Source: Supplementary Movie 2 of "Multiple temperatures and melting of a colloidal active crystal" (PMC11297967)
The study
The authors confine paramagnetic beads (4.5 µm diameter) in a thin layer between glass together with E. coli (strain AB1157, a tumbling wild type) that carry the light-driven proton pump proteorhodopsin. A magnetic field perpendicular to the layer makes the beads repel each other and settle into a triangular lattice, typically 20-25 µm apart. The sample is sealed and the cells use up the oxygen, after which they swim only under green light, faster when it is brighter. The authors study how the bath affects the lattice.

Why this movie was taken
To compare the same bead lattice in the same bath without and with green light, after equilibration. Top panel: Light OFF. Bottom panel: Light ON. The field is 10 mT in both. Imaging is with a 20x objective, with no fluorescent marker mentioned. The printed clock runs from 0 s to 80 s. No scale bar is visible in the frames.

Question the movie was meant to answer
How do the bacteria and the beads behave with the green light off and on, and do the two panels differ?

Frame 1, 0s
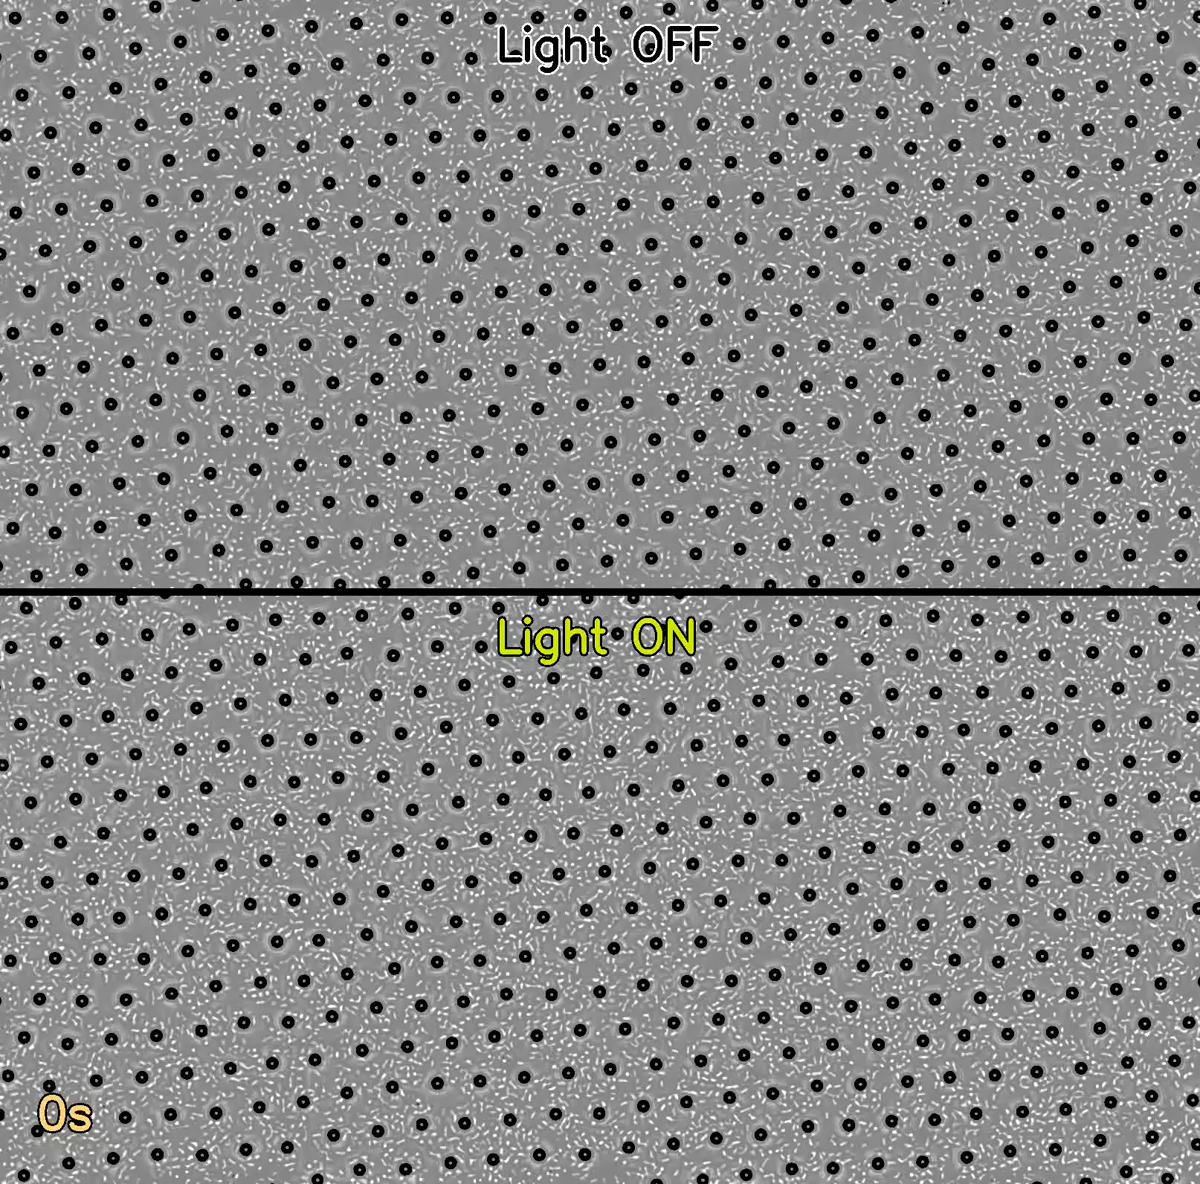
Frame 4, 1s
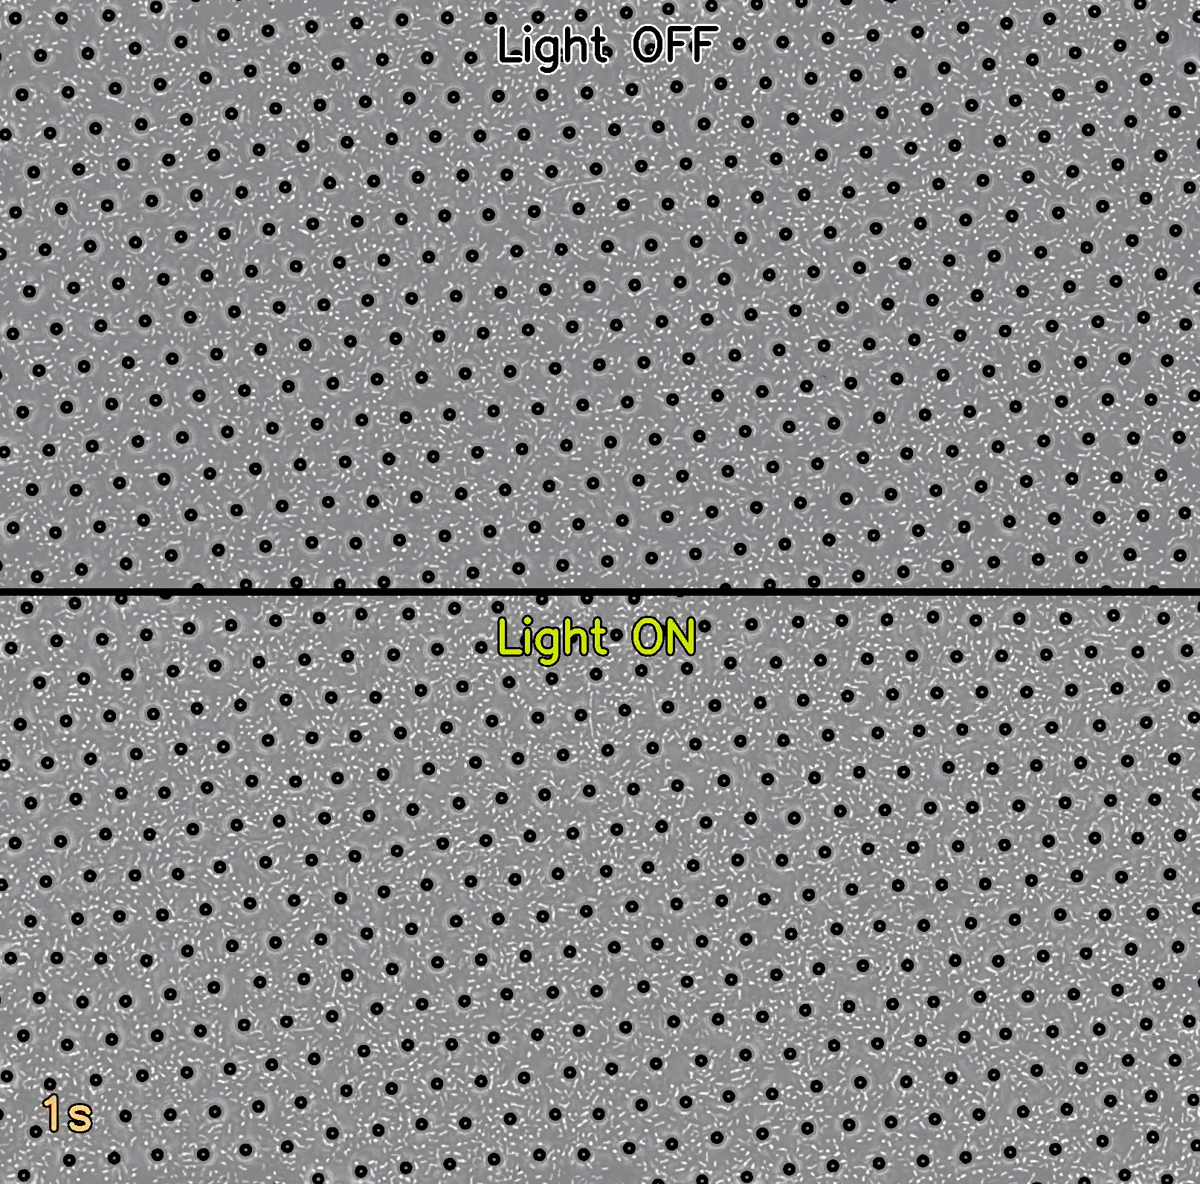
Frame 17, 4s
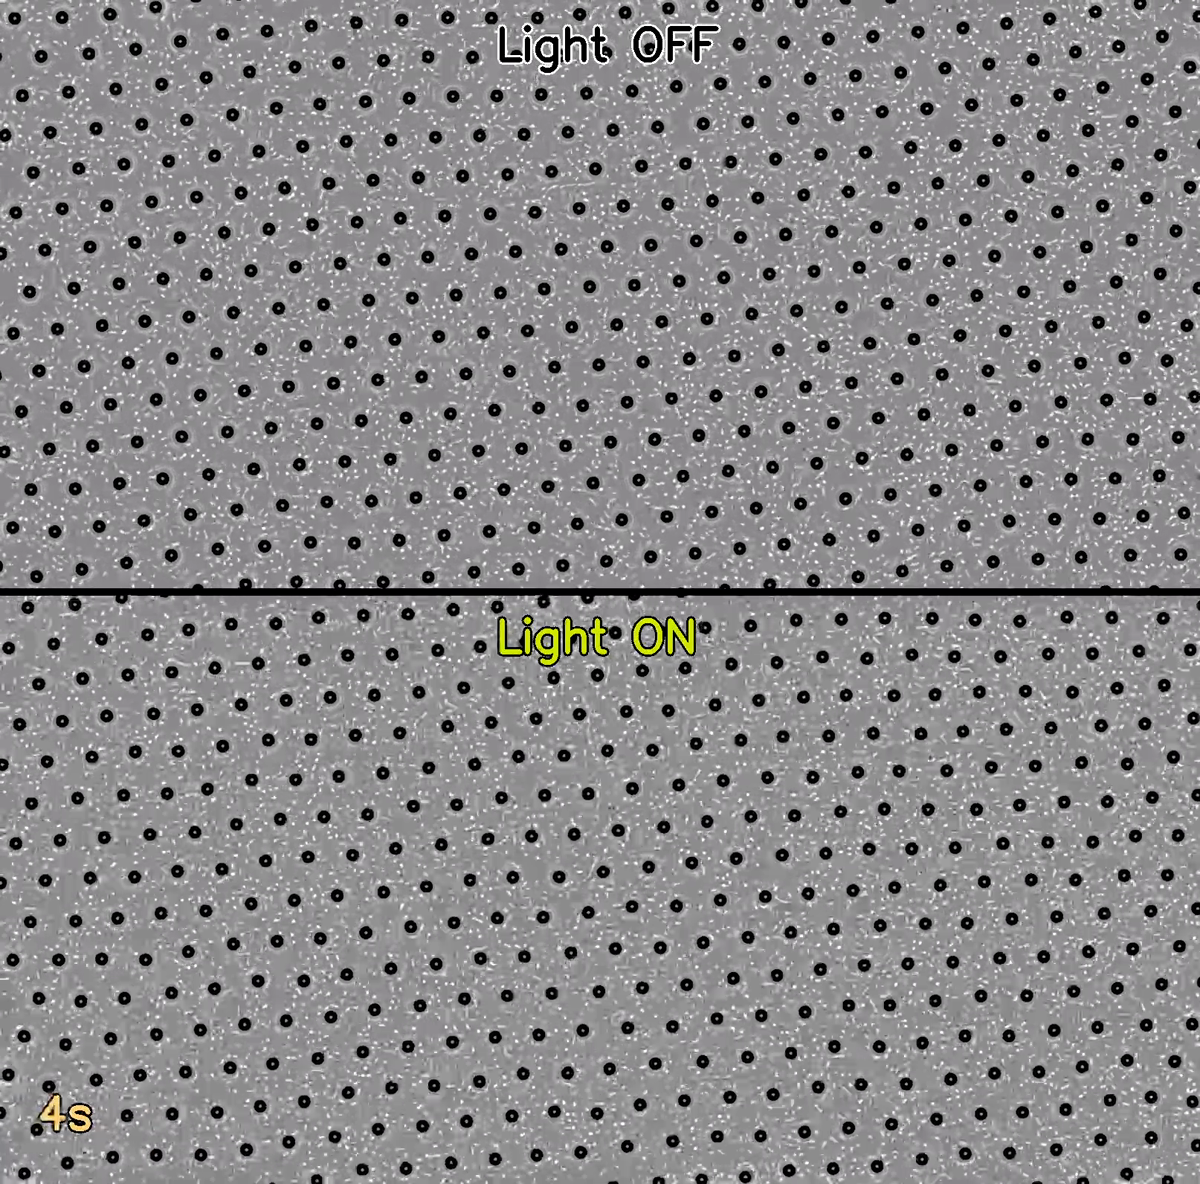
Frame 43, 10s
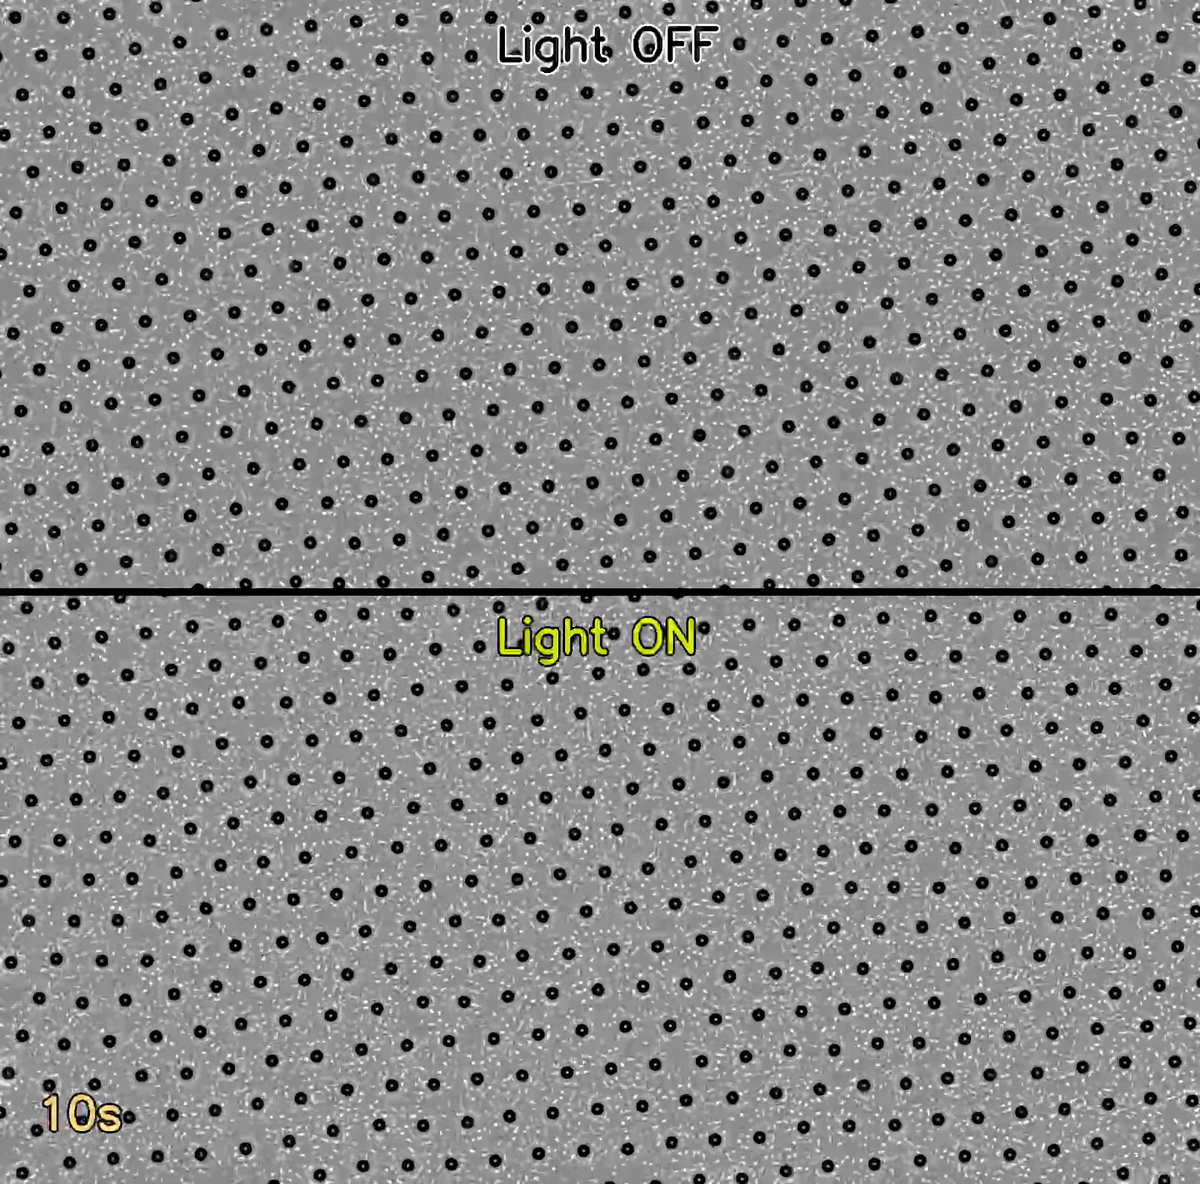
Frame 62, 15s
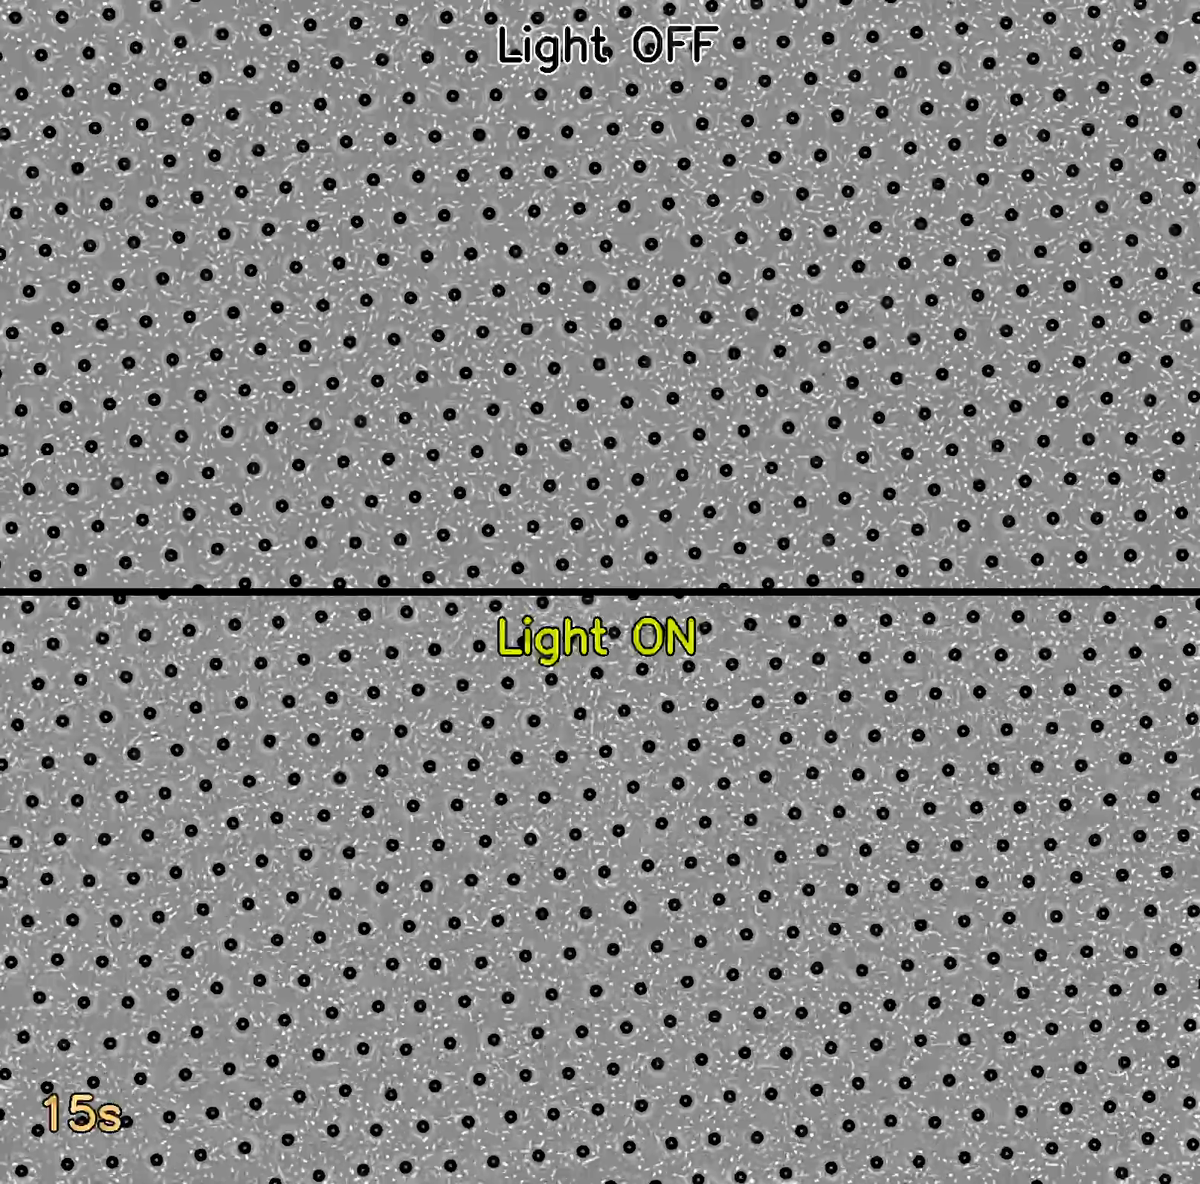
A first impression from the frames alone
Light scales up bead motion by nearly the same factor from one second to nine, without visibly changing how fast caged beads forget their positions. Seen: typical lit and dark shifts in my notes are about 0.6 and 0.26 µm over the first second, 0.9 and 0.4 µm over three, and 1.1 and 0.45 µm over nine. The ratio therefore stays near 2.3-2.5, and bead memory fades by about half in a second in both panels. The fraction of motion shared by neighbours is also similar. Known: E. coli runs typically last about a second, similar to the cage relaxation time here, so the forcing is not obviously memoryless to a bead. Forcing with memory should excite slow, long-wavelength modes more than fast single-bead rattles. Inference: this tumbling bath acts nearly like one higher temperature at all resolved scales, perhaps because tumbling and many brief encounters shorten the force memory. A small scale-dependent difference could still be hidden.

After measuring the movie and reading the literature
Bright-light bacteria act like one higher temperature
In this one movie the light-driven bacteria raise the shaking of a bead crystal about sixfold in variance in 10 of 10 groups of lattice modes, fast or slow, without clearly changing how fast beads forget their positions, which is the short-memory "single temperature" case the paper already reports.

What could not be tested comes first: there is no smooth-swimming strain, no second light level in this lattice, and no frame faster than 0.25 s. The cause of the effect below is therefore inferred; the effect is seen in one movie.

Dark beads in this crystal jiggle thermally; lit beads are also struck by swimming E. coli. The first reader saw that light enlarges bead motion by nearly one factor at all times while caged beads forget their positions equally fast. That is correct. With 364 dark and 359 lit beads tracked, the lit/dark displacement ratio is 2.38 at 0.25 s, 2.45 at 1 s and 2.53 at 9 s. At 1 s, 359 of 359 lit beads exceed the most mobile dark bead. Cage-relative memory after 1 s is 0.49 dark and 0.515 lit.

The reader's suggested test was a projection on lattice modes. In 10 of 10 mode groups the variance ratio lies between 5.3 and 7.1 at every lag up to 9 s, with no slope against stiffness at 4 s (-0.013, -0.053 to 0.034). Simulated crystals with bath memory of 0.6 s or 0.3 s would give slopes near -0.25 and -0.18, so the flatness is not lack of power. A weak effect remains possible: the 9 s slope is -0.048 (-0.106 to 0.008). Fitted memory is 0.02-0.10 s depending on how tracking noise is treated, and in the most permissive fit 0.3 s is only 30% worse. I claim memory below about 0.3 s, no value. Movie 4, the only other dark/lit pair, has a ratio of 4.1 at 1 s and 5.0 at 32 s.

The interpretation is half supported. The bath does act nearly as one higher temperature, though its kicks have heavier tails (excess kurtosis 0.41 against 0.07). Tumbling is not shown to be the reason: the same tumbling strain gives about 0.1 s in bright light and 0.4-0.6 s in other light conditions, with mode-dependent temperatures at 0.6 s. Encounters that shorten as cells speed up are likelier, but untested. Beads among Serratia likewise lose direction after about 0.2 s of contact.

All this is in the source paper: the abstract states that short persistence gives a single effective temperature, and Fig 2g,h plots this mode test for both regimes. What remains is a direct confirmation by tracking Movie 2. The finding is real and ordinary.

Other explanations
1. Long bath memory (0.6-1 s, run length) that the measurement missed. Against: simulated controls show it would have been seen. Probability 0.02.
2. Tumbling is what shortens the memory (the reader's suggestion). Untested directly. Against sufficiency: the paper used the same tumbling strain throughout (Methods) and gets tau 0.4-0.6 s in other light conditions, with mode-dependent temperature at 0.6 s. Brief contacts, briefer for faster cells, fit better, but that too is inference. Probability 0.15 that tumbling matters materially.
3. Tracking noise or compression creates the constant ratio. Against: dark rms displacement grows from 0.35 to 1.35 px with lag, and fitted lit noise (0 to 0.16 px^2 depending on the fit) is small against lit variances of several px^2 at longer lags. It does bias the 0.25 s point and tau. Probability 0.03.
4. Softer lattice in light. Against: relaxation-rate ratio 0.997 [0.955-1.056], and the ratio is already 5.7 at 0.25 s. Probability 0.02.

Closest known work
Nearest: PMC11297967 (source paper, opened): same system, same mode test, same result at tau of about 0.1 s. Difference: TA/T about 2.6 in Fig 2g against about 5 here, presumably another light level or sample. Left as new: only a direct tracking confirmation in Movie 2.
PMC11509676 (opened, passages): colloids among Serratia in a quasi-2D layer move ballistically below 0.2 s, ascribed to near-field contacts, and diffusively beyond about 0.5 s. Same short memory; free beads, another species.
PMC11116446 (opened, passages): theory of a colloid among run-and-tumble swimmers; diffusivity set by variance and correlation time of the collision force. No crystal.
PMC12771276 (search abstract only, not opened): effective temperature of one probe among active walkers.

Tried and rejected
Measurements against my reading: (a) separate exponential fits gave a ratio rising toward slow modes (Spearman -0.83; slowest transverse group 15.5); not kept because model-free ratios show no such trend, and split halves of the 3 s ratio reverse (7.3 then 4.95). (b) The 9 s slope is -0.048 [-0.106, 0.008], so a weak persistence effect is not excluded. (c) tau moves between 0.018 and 0.103 s with noise treatment, and the simulated 0.09 s case does not match the 0.25 s point. (d) Excess kurtosis of 1 s steps is 0.41 lit, 0.07 dark: the lit bath is hotter but not perfectly thermal; the paper shows this (Supp Fig 5). (e) Movie 4 ratio rises 22% from 1 to 32 s.
Movie 3 as passive control: its panels differ 54-fold at the shortest lag and grow almost linearly, so time base or confinement may differ; unusable. Frame repetition: no identical neighbours. The lags >= 1 s version of the noise test did not finish.

